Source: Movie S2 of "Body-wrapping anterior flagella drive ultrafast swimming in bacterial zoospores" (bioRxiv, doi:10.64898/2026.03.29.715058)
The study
The authors film zoospores of the soil bacterium Actinoplanes missouriensis, which are roughly spherical, flagellated spores released from sporangia on contact with water and motile for about an hour. They measure how the zoospores swim, how their flagella are arranged and how swimming is regulated.

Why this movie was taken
It is part of the basic description of swimming, which was measured at several temperatures. Zoospores, apparently wild type (the legend names no mutant), were released in 25 mM NH4HCO3 and placed in a sealed, BSA-coated glass chamber at 30°C, the optimal temperature for mycelial growth. Unlabelled cells appear as bright spots under dark-field microscopy. One field is shown in three successive sections: the original recording, the same with tracked trajectories, and a slow-motion version of the tracked one. Track colour gives instantaneous speed (bar at lower left, µm/s; blue slow, red fast). The clock at upper left is probably in seconds and may restart between sections. Scale bar 30 µm. The frame interval is not stated for this movie; a related figure used 5 ms.

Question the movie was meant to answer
How fast do individual zoospores move at this temperature, what paths do they follow, and how much do they differ?

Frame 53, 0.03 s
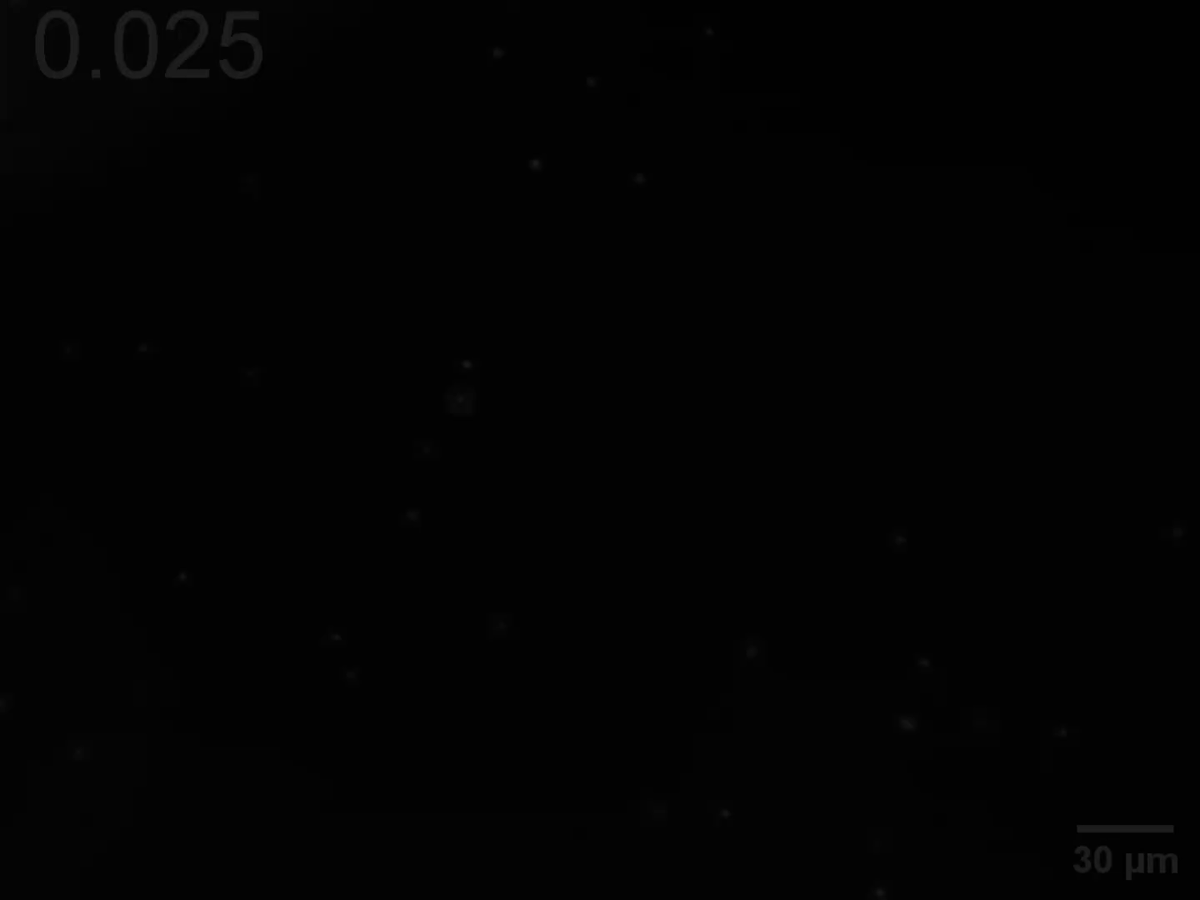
Zoospores of *Actinoplanes missouriensis* are the dispersal stage of a soil bacterium that otherwise grows as a fixed, branching mycelium. Water opens the sporangium and frees roughly spherical cells, which swim for about an hour before, as known from other work, settling and germinating. Each cell is driven by flagella: in bacteria generally, a rotary motor in the cell envelope, powered by ion flow across the membrane, turns a helical filament that pushes against the water. At this size viscosity overwhelms inertia, so a cell stops almost as soon as its motors do, and its instantaneous speed closely reports propulsion. Warmth should matter, because it affects motor function and metabolism and thins the water; 30°C is the mycelium's growth optimum, though not necessarily the best temperature for swimming. The movie tests how fast individuals go, how straight, and how alike they are.

Here the zoospores are already free and dispersed: some two dozen or more scatter light as separate points, with no sporangium evident. Some are sharp and others diffuse, so they probably occupy different depths, and only in-plane motion will be measured. Two near the centre lie close together, perhaps by chance. The flagella are not resolved, and a single frame cannot show which cells are swimming.

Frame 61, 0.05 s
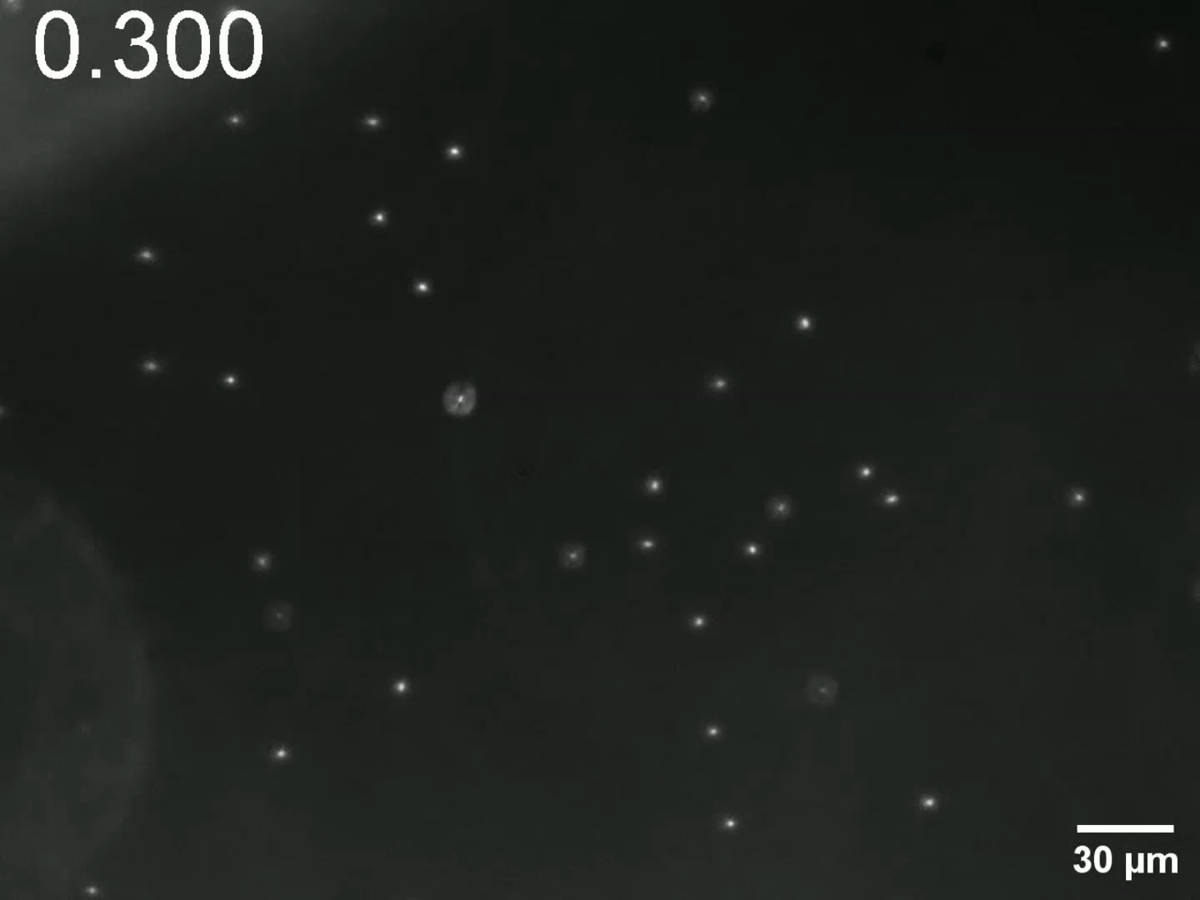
The population is swimming vigorously: by the clock, about 0.28 s was enough to rearrange nearly every zoospore. Their spacings change while one bright, defocused particle near the centre and the faint background structures stay put, so stage movement or uniform drift does not explain it; rotating flagellar motors very probably do. Brownian motion would move cells of this size by only about a micrometre.

That fixed particle was one of the pair noted earlier. Its neighbour is gone, so they were probably close only by chance. It could be a zoospore stuck to the glass, a cell whose motors are off, or debris.

Individuals cannot be matched securely across gaps this long. One isolated cell has no counterpart within about 50 µm after 0.15 s, so it either swam at over 300 µm/s, exceptionally fast for a bacterium, or left the focal depth. Changes in sharpness among the spots fit swimming in three dimensions. The tracks should distinguish these possibilities.

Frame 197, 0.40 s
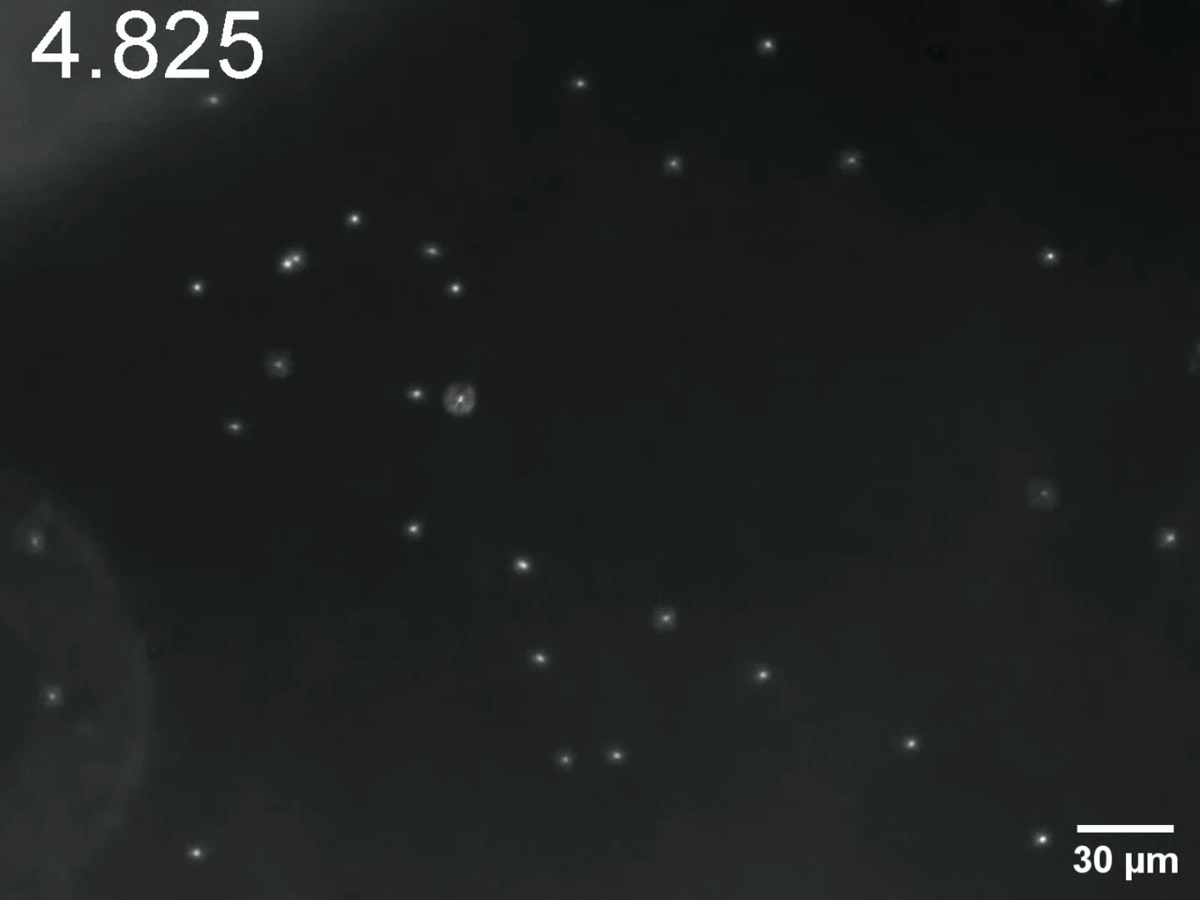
The zoospores keep swimming throughout these 4.5 s by the clock, with no sign that the population is slowing or settling. Most change place completely between views a fraction of a second apart, so their flagellar motors are probably turning nearly continuously, drawing on a sustained ion gradient. A small minority barely travels, however. Besides the fixed central particle, one cell stays within about 5 µm for nearly a second and a few others creep only some 10-40 µm over one to three seconds. Their motors may be weak, or their thrust poorly directed, or their bodies loosely held.

The visible number rises and falls, from the high twenties to the mid-forties, with no lasting loss. Cells probably swim in and out of the focal layer and across the field's edges. Close pairs and small groups form and disperse, and a spot beside the fixed particle is later gone. These are probably chance crossings, some only overlaps in depth, and neither clumping nor attachment accumulates, as expected on BSA-coated glass. Individual speeds and turns still need the tracks.

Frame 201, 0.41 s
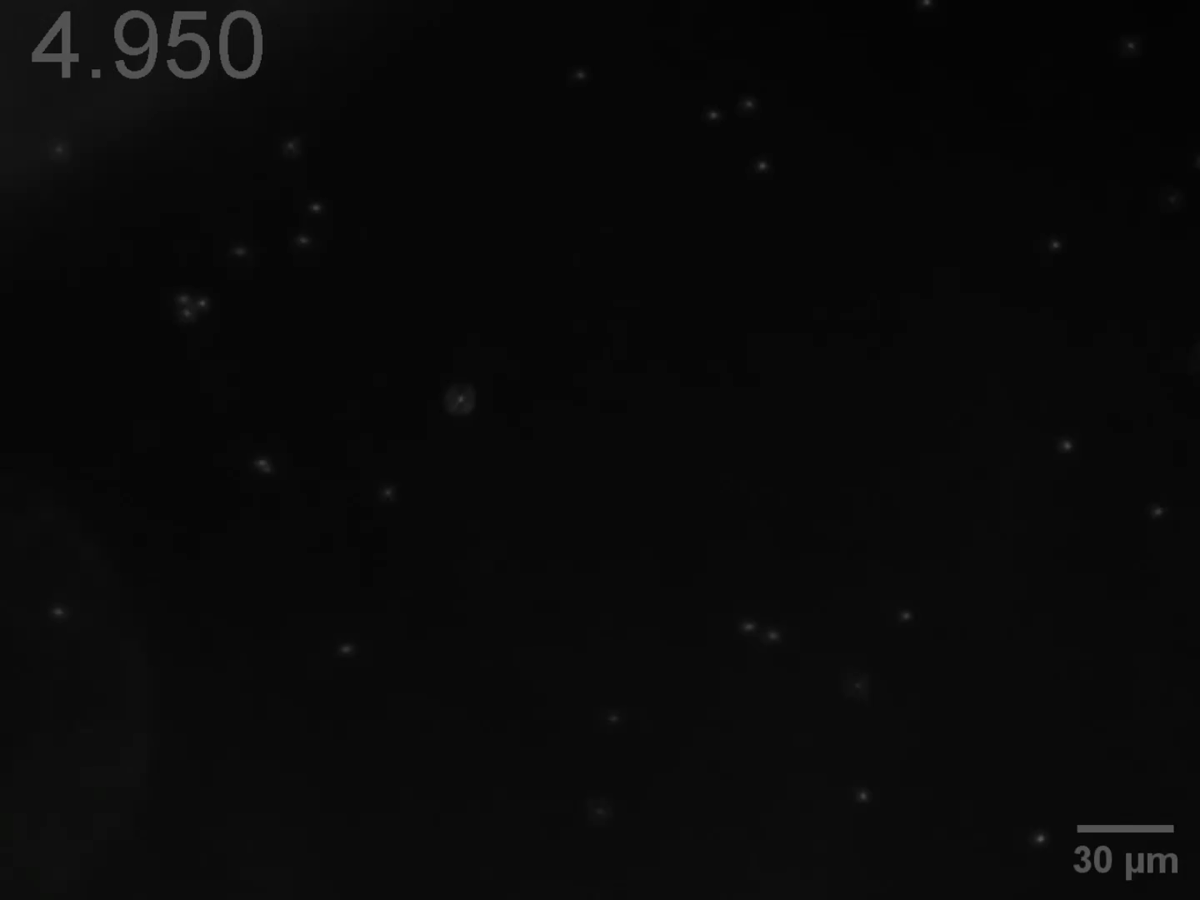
The zoospores are still swimming as the untracked section ends. The dimming is an editing fade that also affects the clock and scale bar, so it is not a loss of cells or motility. Some two dozen spots remain, and 0.125 s by the clock has again rearranged almost all of them around the fixed central particle. One spot near the lower right edge has scarcely moved, so that zoospore was probably slow or paused.

Over this stretch of the recording the middle half of the cells gain about 17-40 µm, or roughly 135-315 µm/s net, while the fastest gain about 60 µm, near 485 µm/s. A cell with no counterpart within 45 µm may therefore simply be a fast swimmer rather than one that left the focal layer. Three spots now lie within about 5 µm of one another, and whether they are crossing or travelling together needs the tracks.

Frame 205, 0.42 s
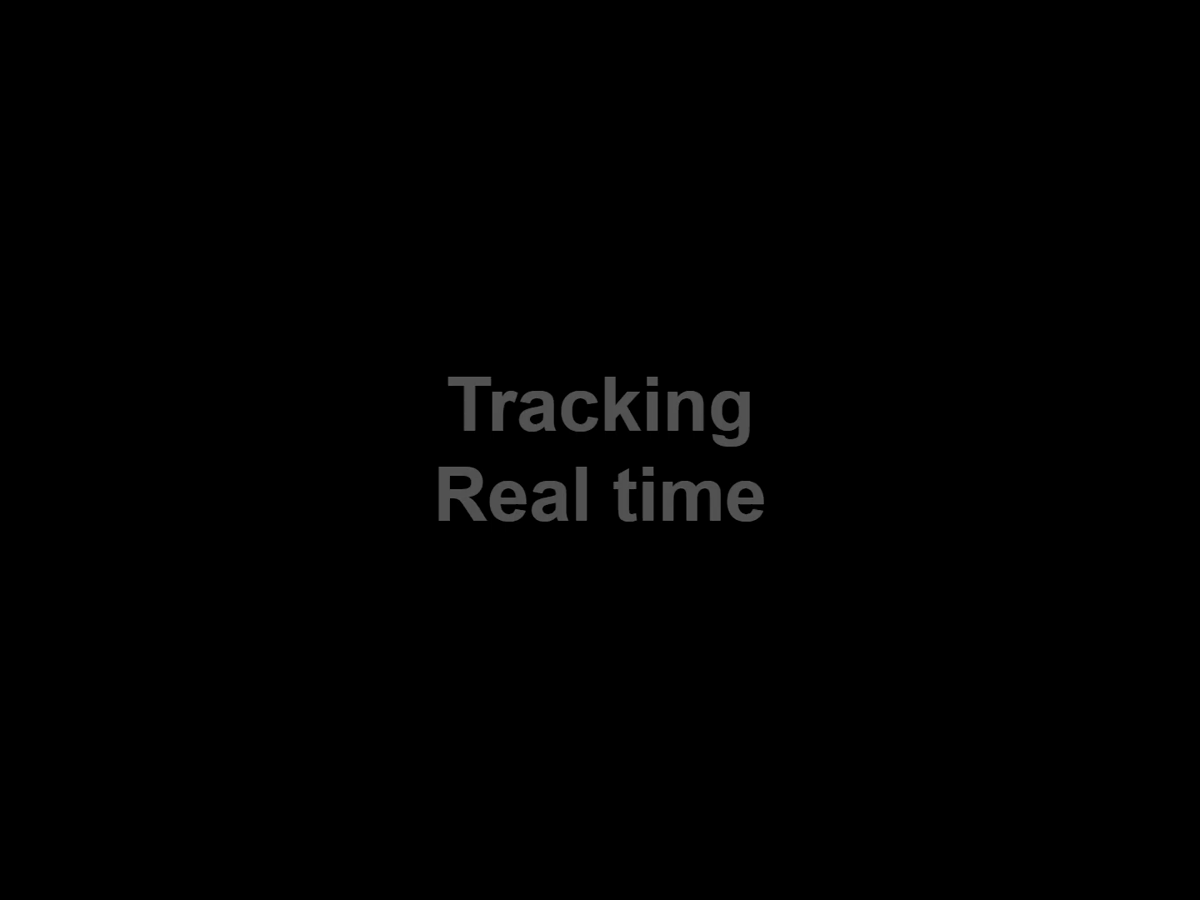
The zoospores are out of view here: a title card announcing real-time tracking replaces them, so this interval says nothing new about their swimming. The next section replays the same recording, so any motility there is the same few seconds of behaviour measured cell by cell, not evidence that the cells kept swimming for longer.

Linking each zoospore from frame to frame should replace my guessed pairings. Similar speeds across cells would suggest similar propulsion, whereas a wide spread could reflect differences in flagella or ion gradient, or simply cells swimming at an angle to the focal plane, which makes them look slower. Within one track, a sudden drop in speed with a change of heading would suggest a motor switching or pausing, and a steady curve would point to a persistent asymmetry in thrust or to the drag of a nearby glass surface.

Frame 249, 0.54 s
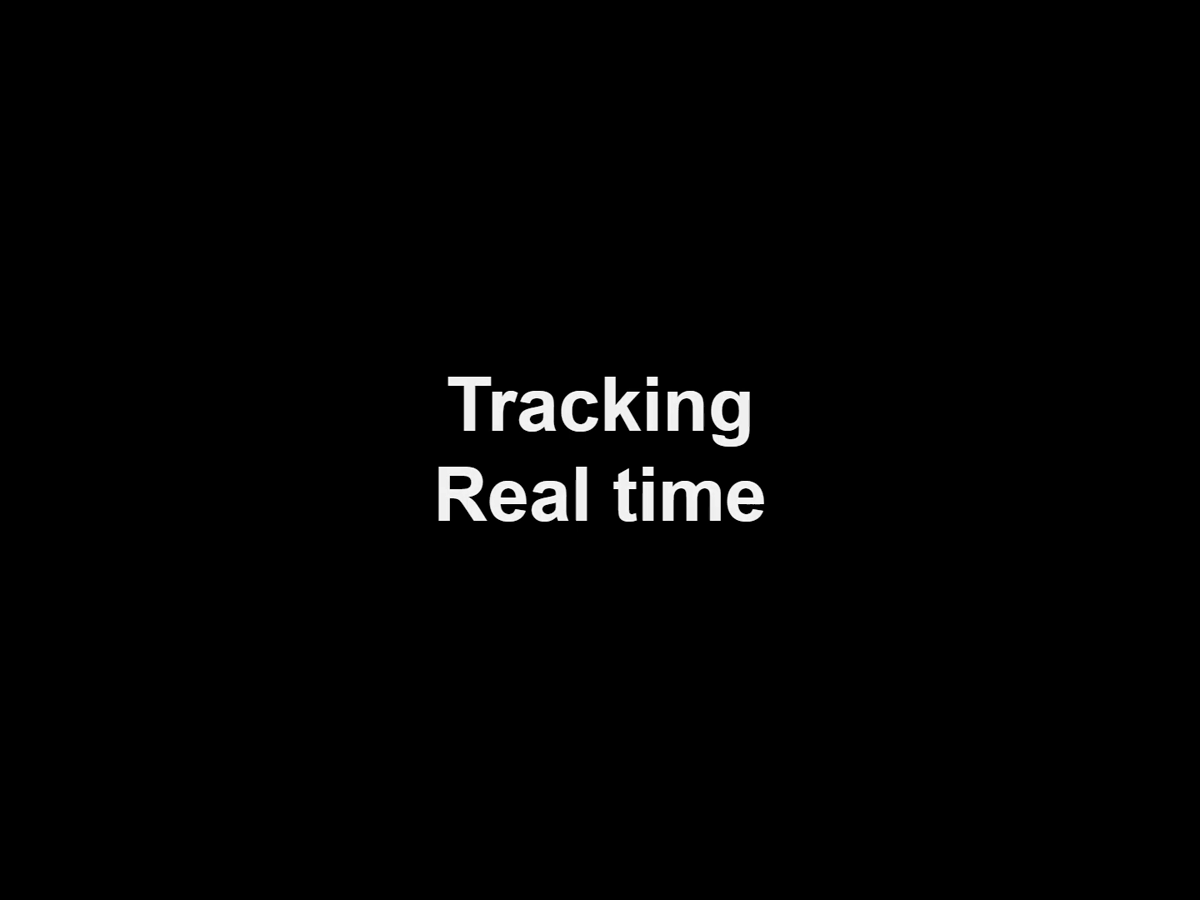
The zoospores remain out of view behind the title card for the whole interval, so nothing new is learned about their motors, speeds or paths. The gap is an editing break, not a period in which the cells stopped or settled, and the last evidence of their behaviour is still the vigorous swimming at the end of the untracked section.

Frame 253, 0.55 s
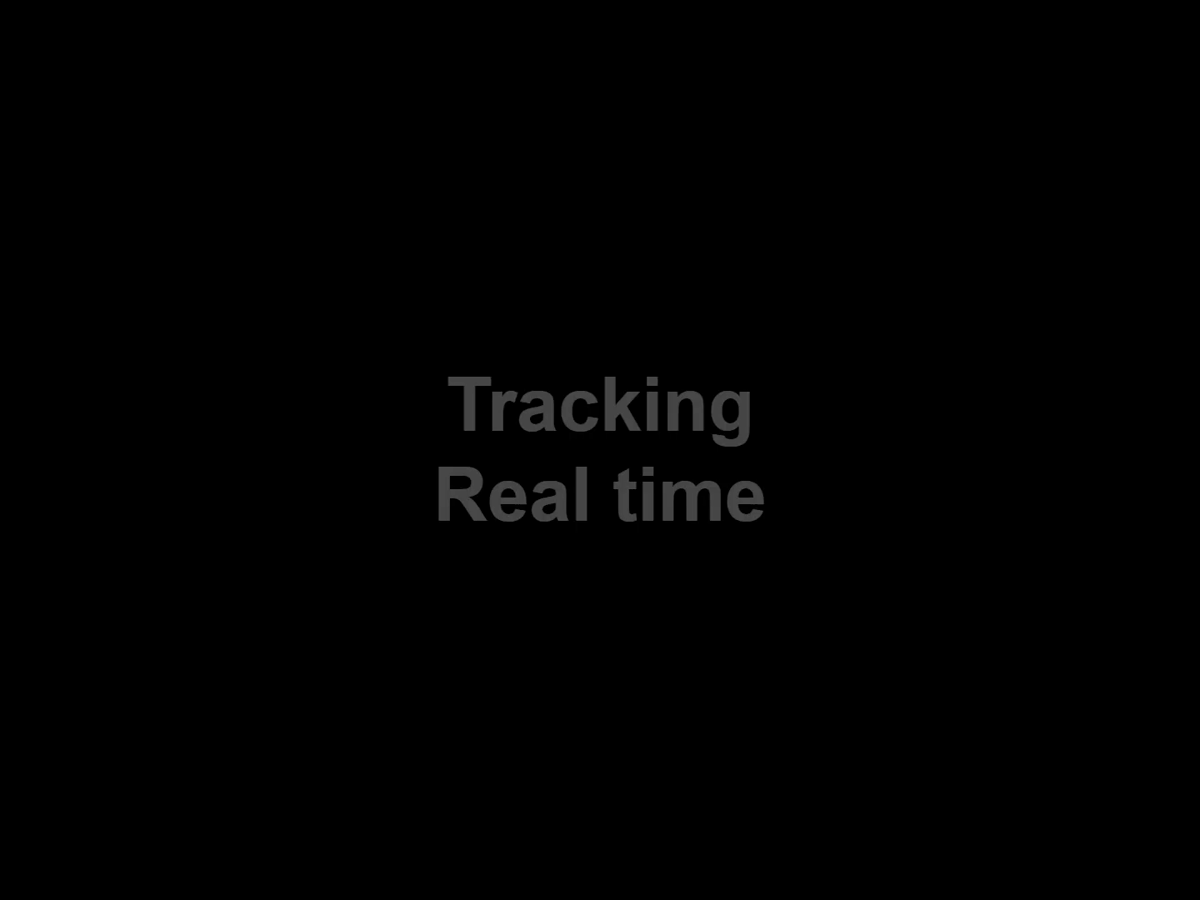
The zoospores are still out of view: the title card is only fading out, so this interval adds nothing about their motors, speeds or paths. The tracked replay should follow, and it will show the same few seconds of swimming already seen, now with each cell's instantaneous speed attached to its path.

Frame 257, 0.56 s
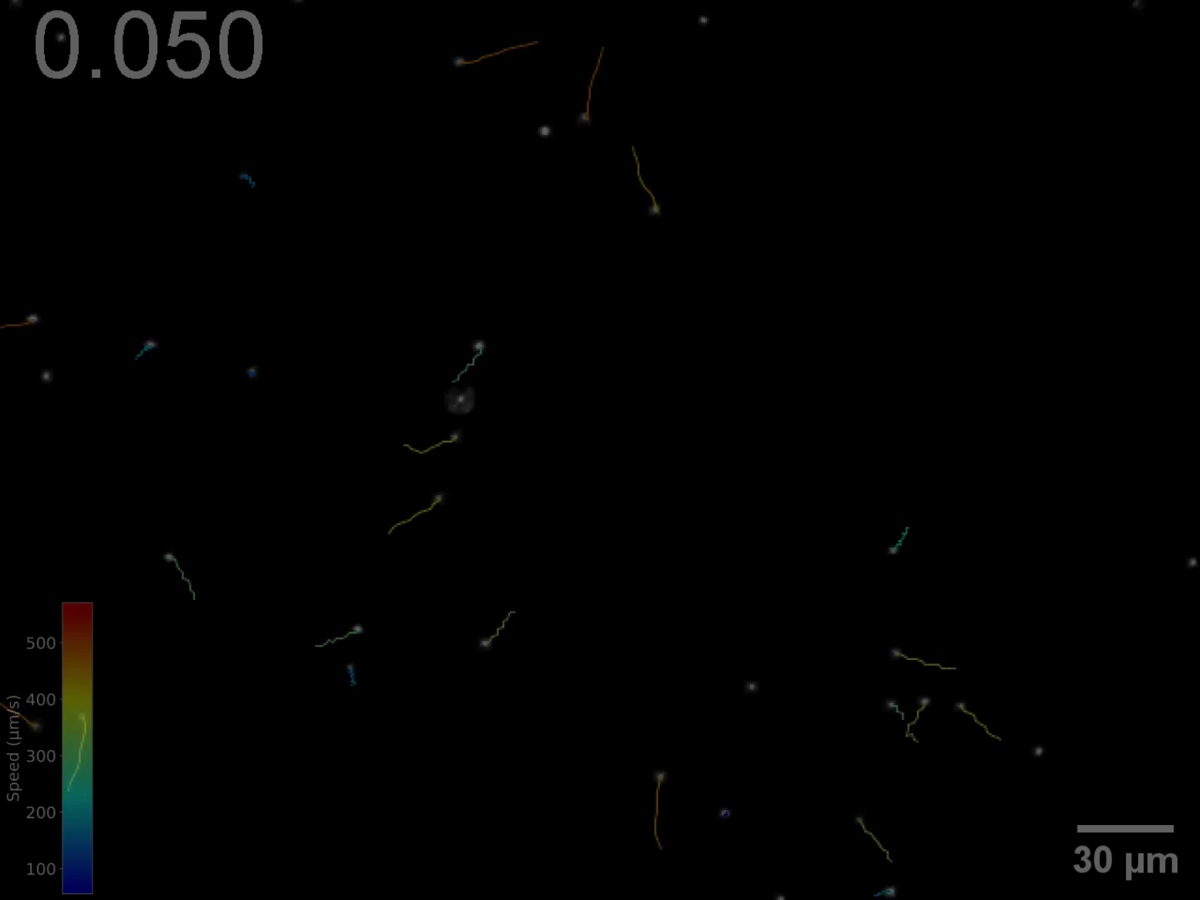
The zoospores are swimming extraordinarily fast, and unequally. Within 0.05 s by the clock, the fastest have covered about 20-25 µm along smooth paths, which agrees with their colour-coded 400-500 µm/s; *E. coli* typically swims at about 20-30 µm/s. Many others fall around 250-400 µm/s, while a few have barely advanced, at roughly 100-200 µm/s or less. Swimming faster than 300 µm/s is common here; similar speeds are known from magnetotactic cocci, which exceed 500 µm/s [PMC7010408].

Headings point in many directions, so each cell propels itself rather than riding a current. Most paths are nearly straight, but one zoospore below the fixed particle has turned without evident slowing, suggesting a reorientation that needs no long pause. Several slower cells leave jagged tracks, from body wobble or localisation error, which would inflate their instantaneous speed. Slow cells may have weaker thrust or be swimming steeply in depth. Some spots have no track, so the tracked cells are only a subset.

